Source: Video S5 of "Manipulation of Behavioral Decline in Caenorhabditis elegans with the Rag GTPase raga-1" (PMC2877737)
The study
The authors film individual Caenorhabditis elegans adults in liquid at different ages and use digital image analysis of body posture to ask how swimming changes with age and whether altering the gene raga-1, which encodes a Rag GTPase linked to the TOR pathway, affects it.

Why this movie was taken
It is the example of an old mutant, to be compared with wild-type worms and with younger adults. It shows a single raga-1(ok386) deletion mutant on day 16 of adulthood, placed alone in about 3 ml of liquid NGM buffer on a standard NGM plate. One greyscale view, with no fluorescent marker; the worm appears dark on a pale background. The original assay recordings were 30 s long at 30 frames per second; this file has 149 frames, and its playback relation to real time is not stated. No clock or scale bar. Head and tail are not labelled.

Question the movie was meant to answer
How does a raga-1(ok386) worm of this age move in liquid, in the timing, shape and regularity of its body bends?

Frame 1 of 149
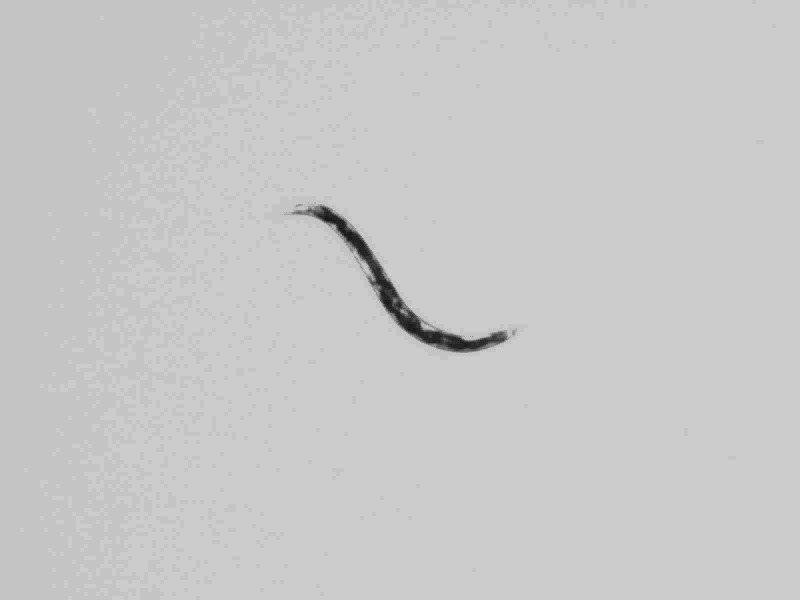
This adult worm swims with 95 body-wall muscle cells, arranged in dorsal and ventral rows along a pressurised, elastic body. Excitatory cholinergic motor neurons contract one side while GABAergic neurons relax the other. Stretch-sensitive feedback helps pass each bend along the body, normally from head to tail in forward swimming. In other work, young adults in liquid beat at roughly two cycles per second with long, C-like bends, whereas crawling worms make shorter, S-shaped waves.

RAGA-1 is a Rag GTPase that helps activate TORC1 when amino acids are plentiful, so the deletion should lower TOR signalling, which promotes growth and, in many settings, ageing. The experiment asks whether neuromuscular output at day 16, when wild-type muscle and movement are usually declining, is altered in this mutant.

The worm now holds two opposite bends, a shallow S, so muscle on opposite sides is probably shortened in the two halves. The curves are smooth, without a kink, and the dark, patchy gut granules fill most of the body between paler ends. Which end is the head is uncertain. One posture cannot distinguish a passing phase of a stroke from a held pose, so rhythm and vigour remain unknown.

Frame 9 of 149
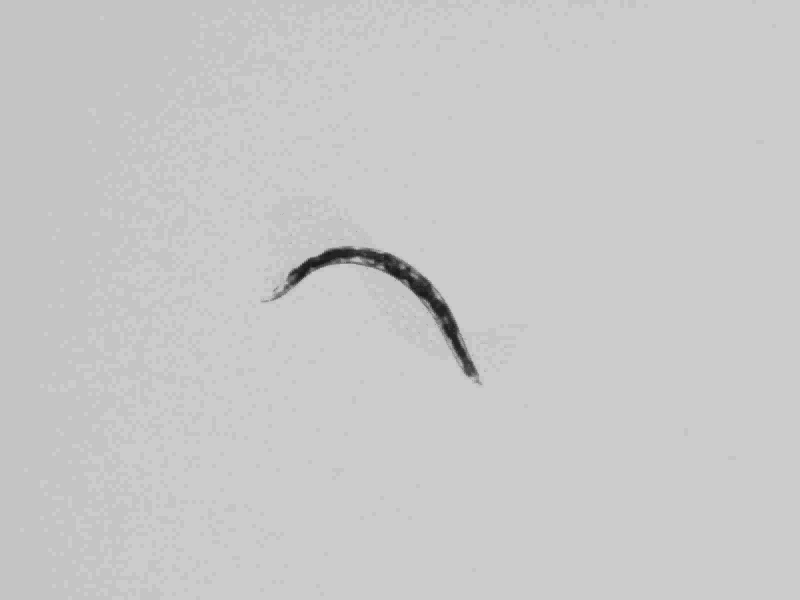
The worm is actively swimming: its motor circuit passes a bend along the body, so the earlier S was a passing phase, not a held pose. The bend near the longer-tapered, paler end spreads through the midbody, while the opposite bend flattens and runs off the other end, leaving one broad C. Muscle on the inner side of the far half has probably taken over as its opposing muscle relaxed, matching alternating cholinergic excitation and GABAergic inhibition, with stretch feedback likely carrying the bend along.

If this is forward swimming, the longer-tapered end is the head; its fine point could equally be a tail, which would mean backward swimming.

The change is smooth, without a visible stall or kink, so coordination still spans the body at day 16. That tip may be starting to straighten for the next counter-bend. Only part of a cycle has passed, so regularity remains untested, and unknown playback timing prevents a beat rate.

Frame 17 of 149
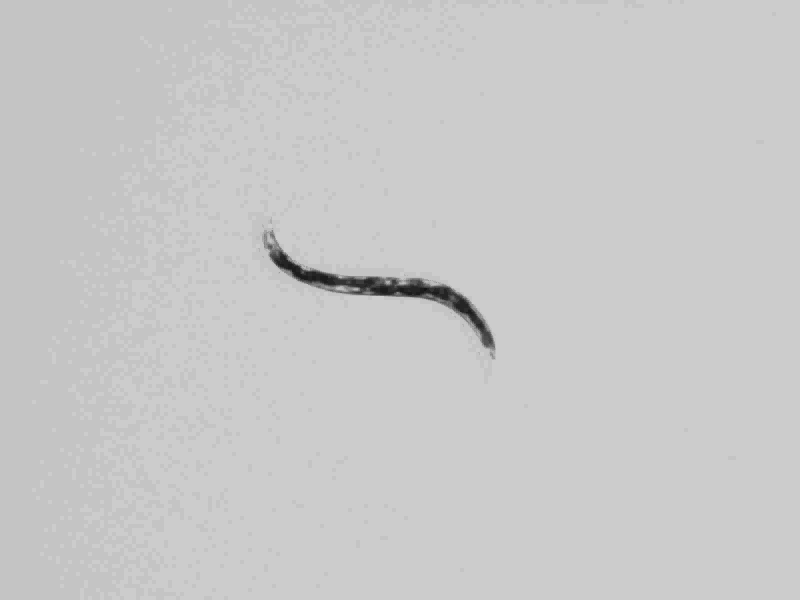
The worm has started the counter-stroke, so its motor circuit is alternating sides rather than making a single bend. The longer, paler end straightens first, then curls the opposite way; the midbody flattens, and the old bend becomes confined to the far third. Muscle on the formerly stretched side near the paler end is now probably contracting while its partner relaxes, as the far muscles finish the previous stroke.

The resulting S has both bends reversed relative to the first frame, so roughly half a cycle has taken about 16 frames. Real-time frequency still cannot be given.

Two successive bends have now travelled from the same end, and its pale, granule-free stretch would fit the pharynx. The head is therefore probably there and the swimming forward, though backward swimming is not excluded.

The reversal shows no obvious kink or unbending segment, suggesting that muscles along the whole body still respond in sequence at day 16. Regularity needs further cycles.

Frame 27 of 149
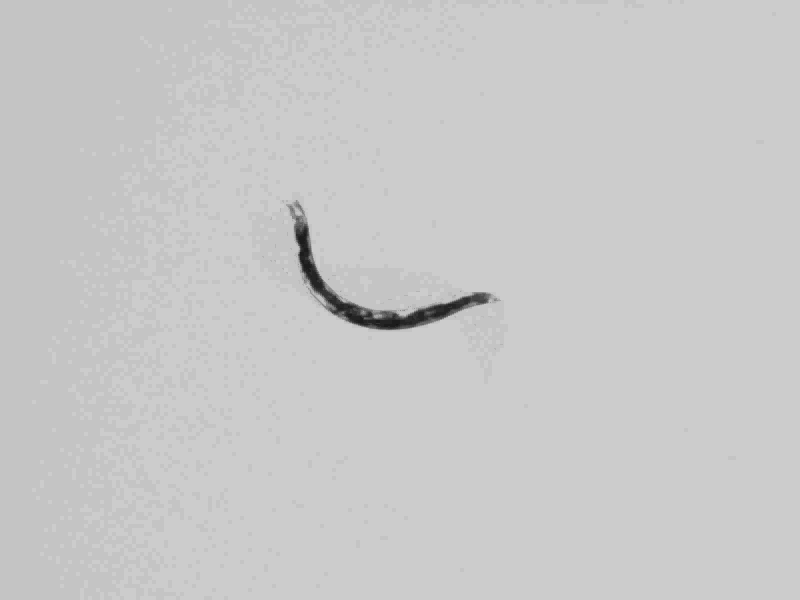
The worm has completed the counter-stroke, with its motor circuit carrying the new bend from the paler, probable head end into the midbody. The bend deepens and moves back along the body, while the old opposite bend shrinks toward the far tip and disappears, leaving one broad C. The midbody muscles on the inner side are now probably shortened and their partners relaxed.

This C curves opposite to the one at frame 9, so this half cycle took about 18 frames, close to the earlier estimate of 16. That suggests a fairly even rhythm, though two overlapping intervals are a weak test.

The paler end stays nearly straight as the bend moves back, then in the last couple of frames tilts outward, probably starting the next stroke. A third bend arising there strengthens the head assignment. The deep C without an obvious kink suggests that this day-16 mutant retains substantial bending capacity, but without a wild-type comparison it cannot be credited to raga-1 loss.

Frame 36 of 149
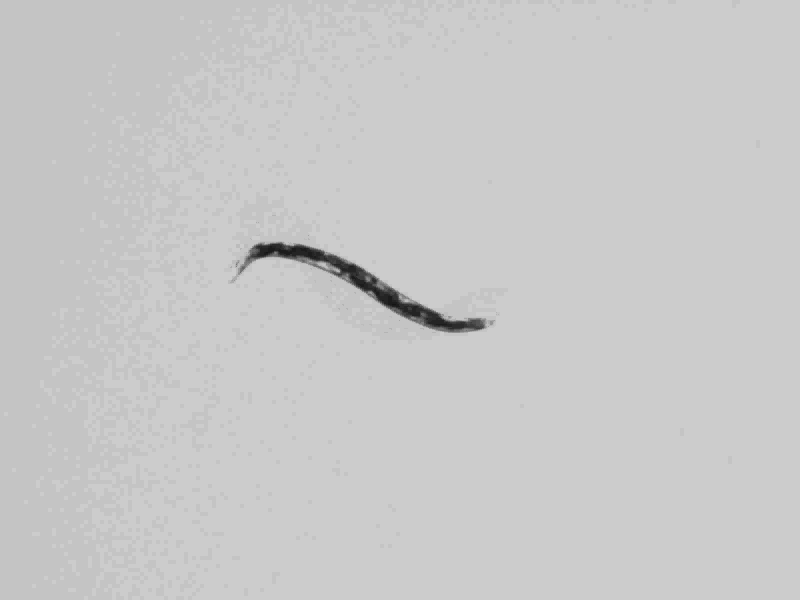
The worm begins its next stroke at the paler, probable head end, and the side-to-side alternation continues through a third successive bend. That end turns first, then hooks firmly. The bend next spreads into the gut-filled front third as the midbody straightens, and the old C shrinks into the far third. Muscle on the previously stretched front side is probably now shortening, while the far muscles are still finishing the last stroke.

The tip bends in the direction it sweeps. Water drag would push it the other way, so this is more likely active contraction than passive trailing. The hook is tighter than the smooth body curve, near where the gut begins. Finer local control of head muscles could explain it, but the sharp taper keeps a tail, and backward swimming, possible.

Both bends are reversed from frame 17. The midbody changed sides near frames 3, 17-18 and 35, so the two half cycles took about 15 and 18 frames. A full cycle is therefore roughly 32-33 frames, with some variation between strokes and not yet a test of long-term regularity.

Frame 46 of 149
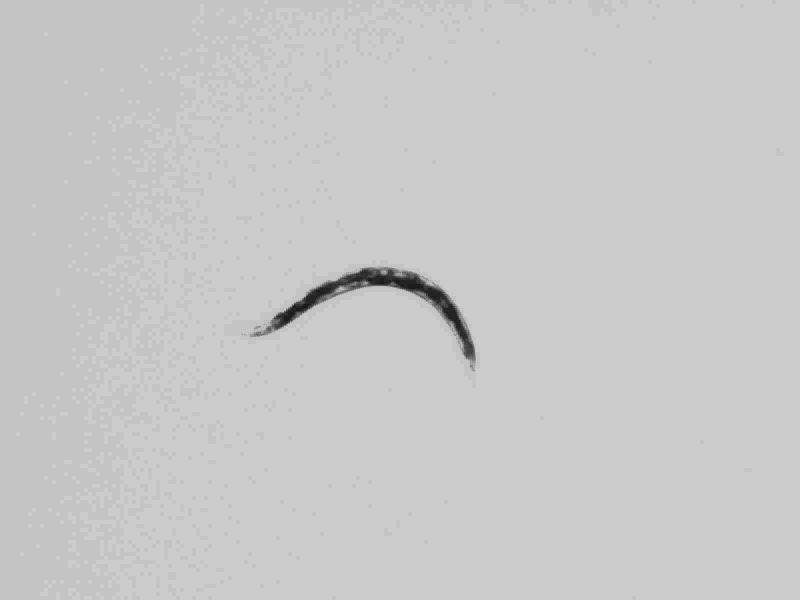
The worm has carried its third bend through the midbody and is already starting a fourth, so the motor circuit is completing a full left-right cycle without a visible pause. The bend spreads back from the paler, probable head end while the old counter-bend runs off the far tip, leaving a broad C. The front third then straightens as the strongest curvature moves into the rear half, where inner-side muscle is probably now shortened and front muscle is being released.

The pale tip turns outward before the gut-filled region behind it straightens. Drag as the neck swept inward could have begun this lag, but the unbending that follows suggests active contraction on the opposite side.

The midbody is most bent near frame 44, about 34 frames after the matching C near frame 10. At 30 frames per second that is roughly 0.9 cycles per second. The study's day-1 wild-type example repeats every 17-18 frames, which at that rate is 1.7 cycles per second, near the usual young-adult value, so 30 frames per second is plausible. This old mutant would then beat at about half that worm's rate. The wave still reaches the far end, so any slowing would not reflect lost propagation.

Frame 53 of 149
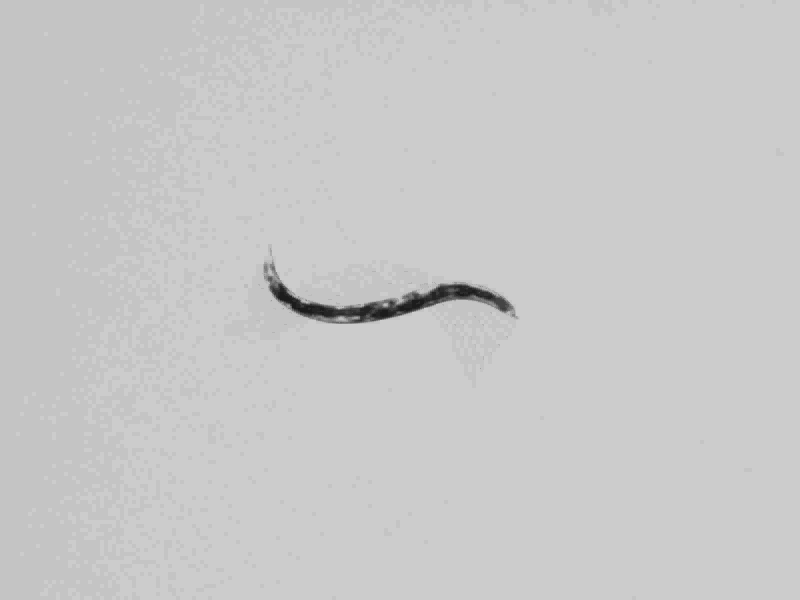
The worm's motor circuit launches the fourth bend from the paler end, confirming the stroke that the tip's outward turn foreshadowed. That end curls first, then the gut-filled region behind it bends the same way, so contraction is probably recruited backward along the side that was stretched a moment ago. The earlier opposite bend retreats into the far third, where inner-side muscle is probably still shortened. The midbody between them is nearly straight as its muscles change over.

This S matches frame 17, with the midbody handovers about 34 frames apart, and reverses that of frame 36 after 16. At mid-body the two sides take similar time. The far third is less even: it stayed bent one way from about frames 9 to 28, then the other for only about 12 frames, so it is biased to one side.

The paler end shows two thin walls around a clear core, one drawn out as a thread, so a fine point alone does not make it a tail. In the study's other movies bends also start at a pale, tapered end. Since sustained swimming is normally forward, this is probably the head.

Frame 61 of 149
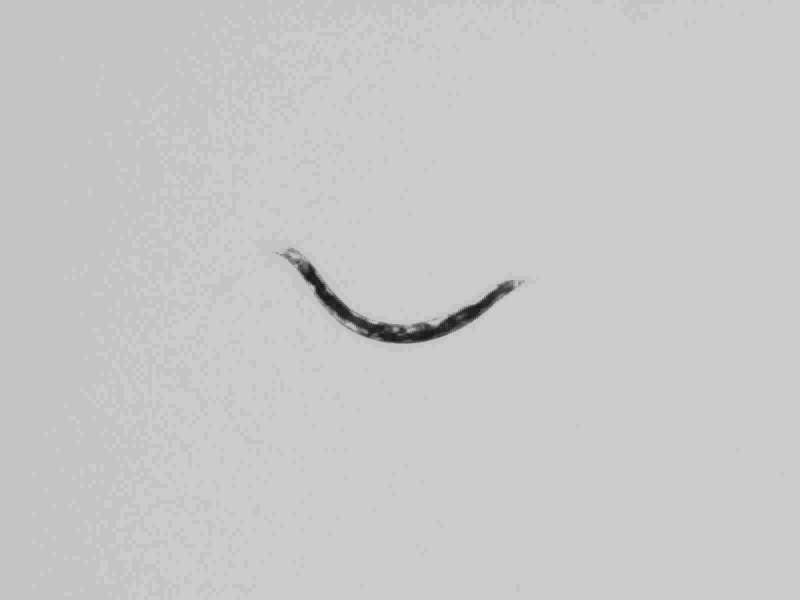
The worm's motor circuit carries the fourth bend into the midbody and prepares a fifth, so the two sides keep alternating without a visible stall. The bend deepens as it leaves the paler end, while the old counter-bend shrinks off the far tip, leaving one broad C by the last couple of frames. Midbody muscle on the inner side is probably now shortened, and muscle behind the paler end is being released as that region straightens.

The pale tip then turns outward, leading the sweep rather than trailing it. Drag would push it the other way, so early contraction on the opposite side is likelier.

This C reverses that of frame 44 after about 16 frames and repeats that of frame 28 after about 32, slightly less than the previous 34-frame interval. Its middle half turns through about 75 degrees, against about 83 in the second bend to the same side, so this stroke is a little shallower.

The far end also finishes in a fine, faint point, so a thread-like tip cannot tell head from tail. The paler end remains the probable head.

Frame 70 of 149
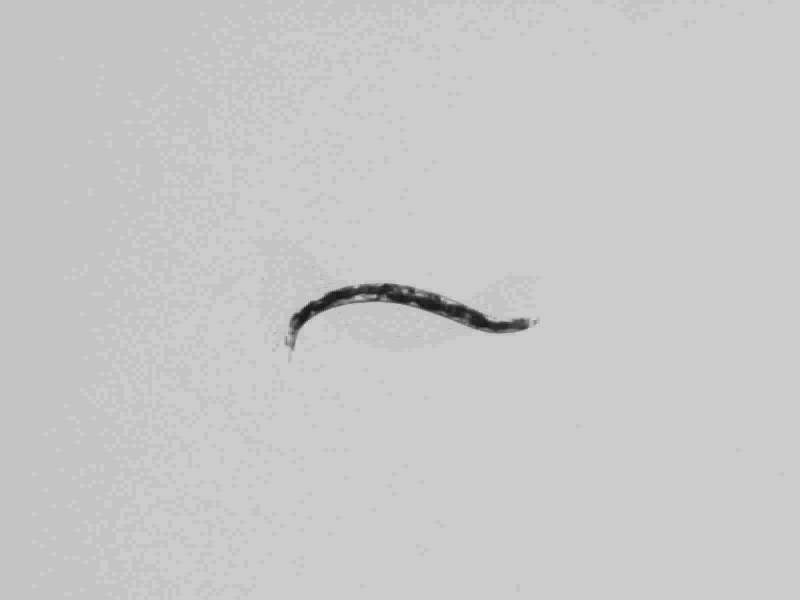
The worm's motor circuit now drives the fifth bend, the stroke that the tip's outward turn at frame 61 foreshadowed. The pale end swings across first and the adjoining gut-filled region follows, then the front half arches while the old bend retreats into the far quarter. Muscle on the side stretched a moment ago is probably contracting behind the pale end, with far-end muscle still finishing the earlier stroke.

The straight zone between the two bends sweeps from roughly the front quarter to the rear third in about seven frames, so contraction changes sides progressively. At that pace, a handover takes about a half cycle to cross the body, which therefore holds little more than half a wave: the wavelength is about 1.6-1.7 body lengths. In other work, swimming in thin fluid also has a wavelength longer than the body (PMC4277086), so this mutant keeps a swimming-type gait at day 16.

The midbody changed sides near frames 35, 51 and 67, so its last two half cycles took 16 frames each and the full cycle 32. The rhythm at mid-body remains steady. The paler end is still the probable head.

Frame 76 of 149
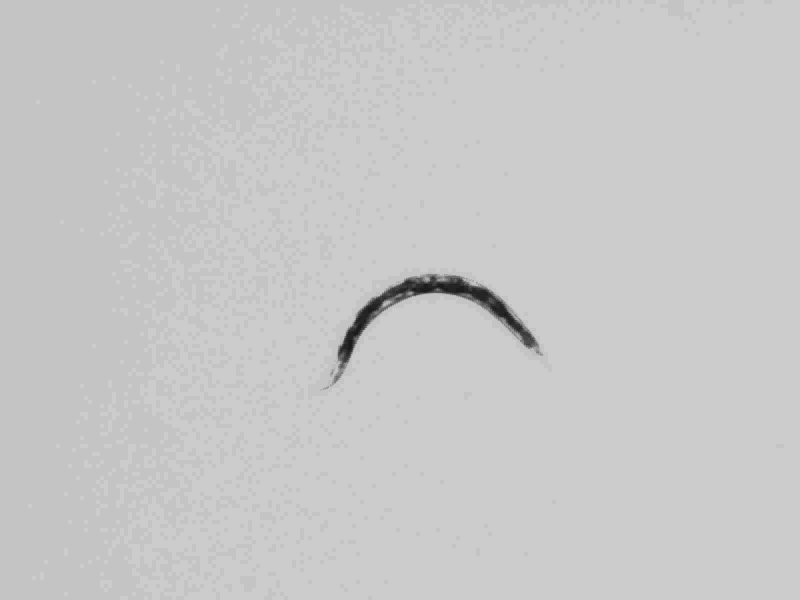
The worm's motor circuit carries the fifth bend into the midbody, so inner-side muscle there is probably now shortening as its partner relaxes. The point of strongest curvature moves from the pale end's third toward the middle, and the old counter-bend runs off the far tip by about frame 74. A single C remains, deepening as the two ends draw together and the midbody shifts slightly the other way, as expected when force is balanced along a body in water.

In the last three frames the pale tip stops following the inward sweep and turns outward. Here it trails, so drag could contribute, but it stayed in line earlier at a similar sweep speed. Muscle there is therefore probably letting go or switching sides. Similar turns preceded the last two strokes; a sixth bend is not yet visible.

This C reverses that of frame 60 after about 16 frames, so the rhythm has not visibly faltered. It is not a mirror image, however. From neck to far end the body turns through about 110 degrees here and about 77 in the previous stroke, so bends to this side are deeper. Unequal muscle output, or a resting curve in the old body, could cause this.

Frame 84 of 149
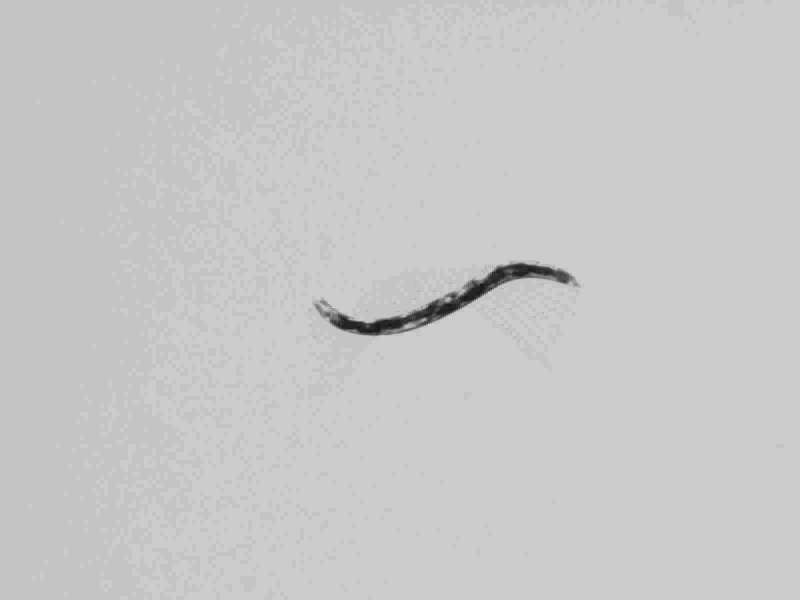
The worm's motor circuit now launches the sixth bend, fulfilling the outward tip turn at frame 76. The pale end and the front half behind it straighten, most rapidly between frames 77 and 79, then bend the other way about three times more slowly. Elastic recoil of the cuticle and stretched tissues could help the fast unbending as inner-side muscle lets go; in other work, worms whose muscles are briefly inhibited straighten through internal elastic forces (PMC8560089). Recoil alone cannot carry the front past straight, so the opposite curl that forms by frame 83 probably reflects active contraction on the formerly stretched side. The old bend is pushed into the far third, where its muscles are probably still shortened.

This S has the same orientation as frame 53. The midbody changed sides near frame 83, about 16 frames after the last handover and 32 after the matching one, so the cycle is steady.

The pale end itself curls less in this stroke: it angles away from the gut-filled region by about half as much as in the second and fourth bends. Weaker contraction near the tip or a slight roll of the body could explain this. Its two thin walls make it look blunt here.

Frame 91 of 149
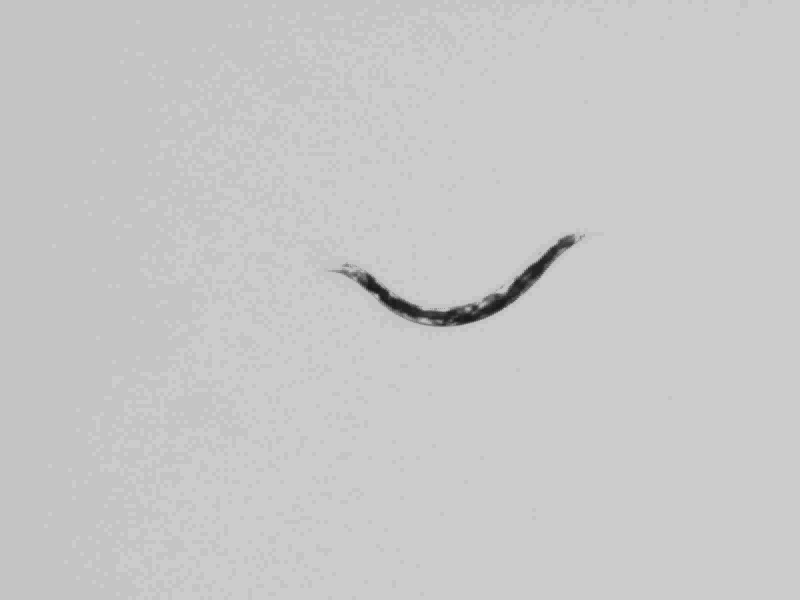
The worm's motor circuit carries the sixth bend from the pale end into the midbody and finishes the handover at the far end. The strongest curvature shifts from the pale end's quarter to mid-body, while the far third unbends steadily and is nearly straight by frame 90, leaving a single C. Muscle on the inner side is now probably shortened along the middle, with far-end muscle releasing the previous stroke.

From about frame 89 the pale tip turns outward, as it did before earlier strokes. It trails its inward sweep, so drag may contribute alongside muscle release; no seventh bend has formed yet.

The thread-like point reappears as the tip turns, continuing one of the two thin walls of the clear end, so its blunter look at frame 84 was probably the viewing angle. The point alone says little about head or tail.

The midbody is most bent near frame 91, 31 frames after the matching C near frame 60, where the first such interval was 34. The cycle is therefore shortening slightly. The bend's middle half reaches about 72 degrees, again a little less than the earlier bends to this side.

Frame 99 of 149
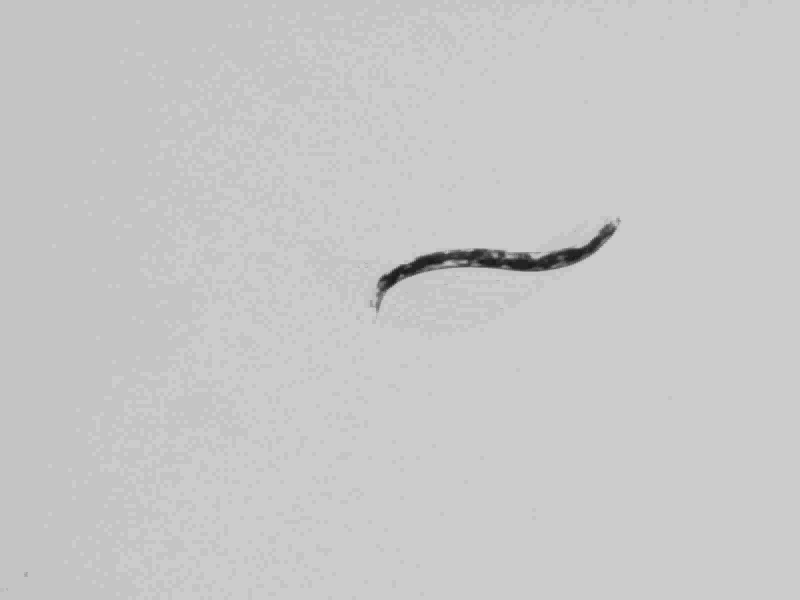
The worm's motor circuit now launches the seventh bend, completing the stroke that the tip's outward turn at frame 91 announced. The pale end angles over first, hinging where the gut begins; the front third flattens, then arches the same way by frames 98-99, while the old bend moves from the midbody into the far third. Muscle on the stretched side is therefore probably being recruited backward from the pale end, with far-end muscle still finishing the sixth stroke.

This S reverses frame 84. The midbody changes sides near frame 99, 31-32 frames after the matching handover near 67, against about 34 in the longest earlier cycle. The shortening is slight, and alternation continues.

The whole body also shifts toward its far end, opposite to the thrust expected from this wave. A drifting particle moves similarly, so liquid flow is probably carrying the worm. Displacement could not settle head and tail in any case, because thrust follows the direction of the wave, whichever end starts it.

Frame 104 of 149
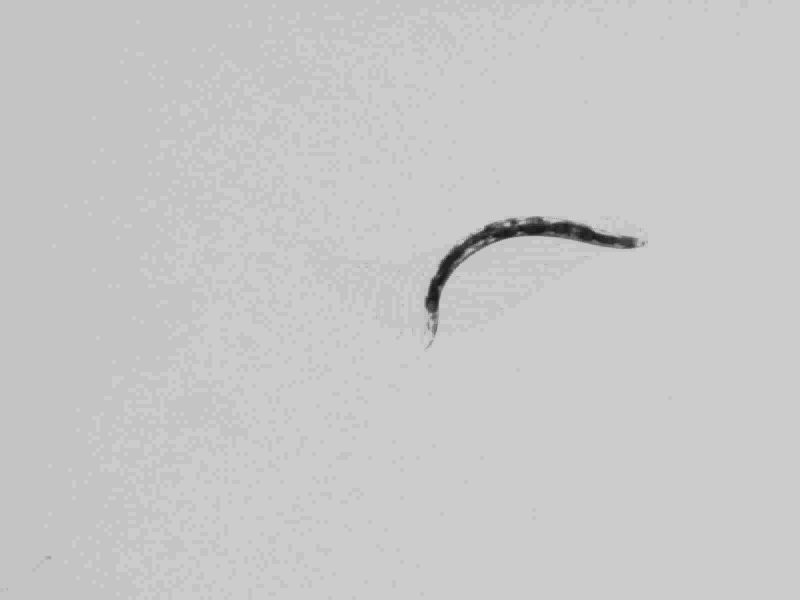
The worm's motor circuit carries the seventh bend from the front third into the midbody, deepening it from a shallow arch into a broad C. The handover zone moves from near mid-body into the far quarter, where the old bend unbends most clearly from frame 101 and leaves only a slight counter-curve. Inner-side muscle along the middle is probably now shortening, while the far-end muscle that powered the sixth stroke is releasing.

The pale tip follows the sweep until about frame 102, then begins to turn slightly outward. As before, drag or muscle release could explain this, and no eighth bend has formed. Similar turns began near frames 74 and 89, giving half cycles of about 15 frames: the alternation remains even, with a cycle near 30.

Body and particle again drift together, consistent with liquid flow. Gut-like dark material reaches almost to the far tip, leaving little room for a pharynx; this mildly favours the pale end as the head.

